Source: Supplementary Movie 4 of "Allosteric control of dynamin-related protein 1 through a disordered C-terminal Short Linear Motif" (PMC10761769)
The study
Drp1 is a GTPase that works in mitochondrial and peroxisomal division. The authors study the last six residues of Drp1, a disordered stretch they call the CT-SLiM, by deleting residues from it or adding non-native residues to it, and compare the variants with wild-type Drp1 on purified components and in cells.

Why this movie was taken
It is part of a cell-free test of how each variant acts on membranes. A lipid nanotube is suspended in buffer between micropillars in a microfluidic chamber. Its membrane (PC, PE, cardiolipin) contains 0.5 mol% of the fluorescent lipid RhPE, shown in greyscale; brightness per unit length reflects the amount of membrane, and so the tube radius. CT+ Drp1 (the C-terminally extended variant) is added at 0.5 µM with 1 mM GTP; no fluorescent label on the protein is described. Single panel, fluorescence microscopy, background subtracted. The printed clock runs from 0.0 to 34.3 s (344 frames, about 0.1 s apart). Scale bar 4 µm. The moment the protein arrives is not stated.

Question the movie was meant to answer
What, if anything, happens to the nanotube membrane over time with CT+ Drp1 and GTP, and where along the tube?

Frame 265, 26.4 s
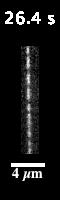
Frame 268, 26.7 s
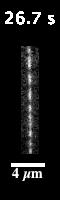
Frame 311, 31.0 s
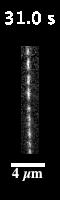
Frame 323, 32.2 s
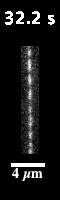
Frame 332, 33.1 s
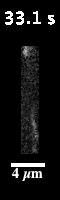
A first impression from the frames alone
About ten seconds of arrested constriction, then failure within about 0.2 s. Frames: the dips deepen until about 23 s, then average about 40–50% of starting RhPE with little further change, and the tube is lost between 32.9 and 33.1 s. No dip visibly deepens just before failure. Established: Drp1 collars constrict with GTP, and scission depends on radius and tension. Inference: constriction and cutting may be separable here, with cutting awaiting a rare local event (partial collar disassembly, a pore at a collar edge, a tension spike). A final tightening shorter than one exposure or below the optical limit could also be hidden.

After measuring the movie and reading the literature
Squeezed membrane tube stalls, then suddenly breaks
On one lipid tube, six of eight squeezed spots, including the three deepest, stopped getting measurably narrower for about nine seconds before the tube broke within about 0.2 s, but a short or very local last squeeze would have been missed.

The tests that would show cutting to be a separate, rare step (many tubes, calibrated radius and tension, nucleotide controls, faster imaging) cannot be run on this material. What follows concerns one tube and one break.

A lipid tube exposed to CT+ Drp1 and GTP develops narrow spots and then breaks. In the last nine seconds before the break, 6 of 8 spots show no measurable narrowing, including all three that the first reader named. Earlier, the two deepest narrowed by 0.05-0.07 of starting lipid per second. The mid-tube spot had nearly stalled by 19-20 s.

The arrest is not general. Two of 8 spots keep deepening, the mid-tube spot lengthens, the narrowed fraction of tube rises from 0.216 to 0.265, and the segments between spots brighten. In the last second the three named spots do not deepen, but two others fall, one strongly (row 89, z -4.1; row 6, z -2.0). Neither sits at the dimmest zone when the tube breaks, near row 18, and eight spots were tested, so this is noted, not relied on.

The silence before the break is weak evidence. A simulated one-second drop of 0.13 is found in 21 of 24 trials but one of 0.07 in only 9 of 24, while a neck of 30-100 nm collapsing should give 0.02-0.07 under an assumed blur. The paper's cryo-EM of CT+ at <7 nm makes such a hidden step plausible.

The plateau also follows a sudden event: between frames 226 and 227 the lower pattern moves 3 px along the tube and the tube shifts sideways. Slip or unrecorded time is undecided.

Over a matched 9.6 s before loss, spots are flat in 2 of 3 other fission movies (ΔCT4, 2 of 2 spots; WT + GIPC-1, 4 of 4) and deepen in ΔCT6 (1 of 1). Over 48 s, 2 of 4 WT + GIPC-1 spots do deepen. Flatness before loss is thus not special to CT+.

The source paper plots this kymograph, step included, without timing the plateau, and reports a stable radius for WT. The nearest paper, Kamerkar 2018, shows Drp1 constricting tubes with and without cutting; exponential fission times are known for dynamin. Left as new are an interval and depths for one tube. That collars cause the dips, and what triggers the cut, is inference.

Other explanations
1. Final tightening hidden by blur or a 0.1 s exposure (about 0.55; overlaps with the best explanation). For: blur estimate and 9 of 24 detection at a 0.07 drop. Against: a drop of 0.13 or more lasting 1 s would usually be seen (21 of 24).

2. Slow approach to a threshold rather than arrest plus a random wait (about 0.3). For: 2 of 8 dips deepen, rows 6 and 89 fall in the last second, narrowed fraction grows, the ΔCT6 dip deepens, 2 of 4 WT + GIPC-1 dips deepen over 48 s. Against: 3 of 3 deepest dips flat; the dimmest zone at the break is near row 18, not row 89 or 6; segments between dips brighten, which simple rising tension does not predict.

3. Plateau set by the 22.6 s event, a slip of the tube or unrecorded time (about 0.2 that it matters). For: 3 px one-frame shift with lateral shift. Against: row 51 had nearly stalled before it. WT Movie 1 jumps 8 px and returns 3 px, which favours slip there; Movie 4 is undecided.

4. Saturation, focus or bleaching (<0.05). Against: saturated pixels ≤0.34% in sampled frames, same cross-section across the jump, mean signal 1.02 to 0.97.

5. Break from light or flow unrelated to protein (about 0.1). For: no protein-free movie. Against: the WT tube survives about 390 s of filming; 104 CT+ tubes cut and 19 not, against 3 and 93 for WT.

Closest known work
NEAREST: PMC6286342 (Kamerkar 2018, passages opened). Same: Drp1 with GTP constricts tubes; constriction may relax without cutting on wide tubes; 26 of 35 cuts left the scaffold intact (edge-biased). Differs: supported tubes, WT Drp1, further constriction seen before fission, no plateau duration in the passages read.

PMC10761769 (source, opened): the same tube is plotted in Fig. 4a; WT stable radius stated. No CT+ plateau timing.

PMC5663480 (endophilin/dynamin, passages opened): exponential fits to fission times from injection (15.8±3.7 s apparently dynamin alone; snippet truncated); cites Morlot 2012 for thermally driven cutting at the constricted edge. Morlot not opened. Differs: dynamin, clock starts at injection.

PMC11189461 (model, passages opened): fission time and energy barrier, centre or edge by coat length.

PMC12778047 (review, passages opened): constriction alone can be insufficient; tension then cuts.

PMC13534707 (Vps1, opened): no plateau timing in the passages returned.

LEFT AS NEW: only the measured interval and depths for one CT+ tube, with the counts of flat and changing dips.

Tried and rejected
(a) A splice as the certain cause of the step: the lower pattern matches before and after with a 3 px shift and Movie 1's step slides and partly returns; missing time stays possible. (b) 'New dips appear at 227' from the first kymograph: withdrawn, they were present, shifted and weaker. (c) Early track values of late lower dips: tracks merge, not used. (d) Exact break site: recoil blur. (e) Row 21 last two frames 0.62 against 0.456±0.087: within noise. (f) Detection limit 0.08-0.10: replaced by the injection test. (g) Movie 5 as a non-repeat, from whole-movie blocks: narrowed after a matched 9.6 s window. (h) The Movie 3 slope is followed back from the final dip position, which can favour deepening.

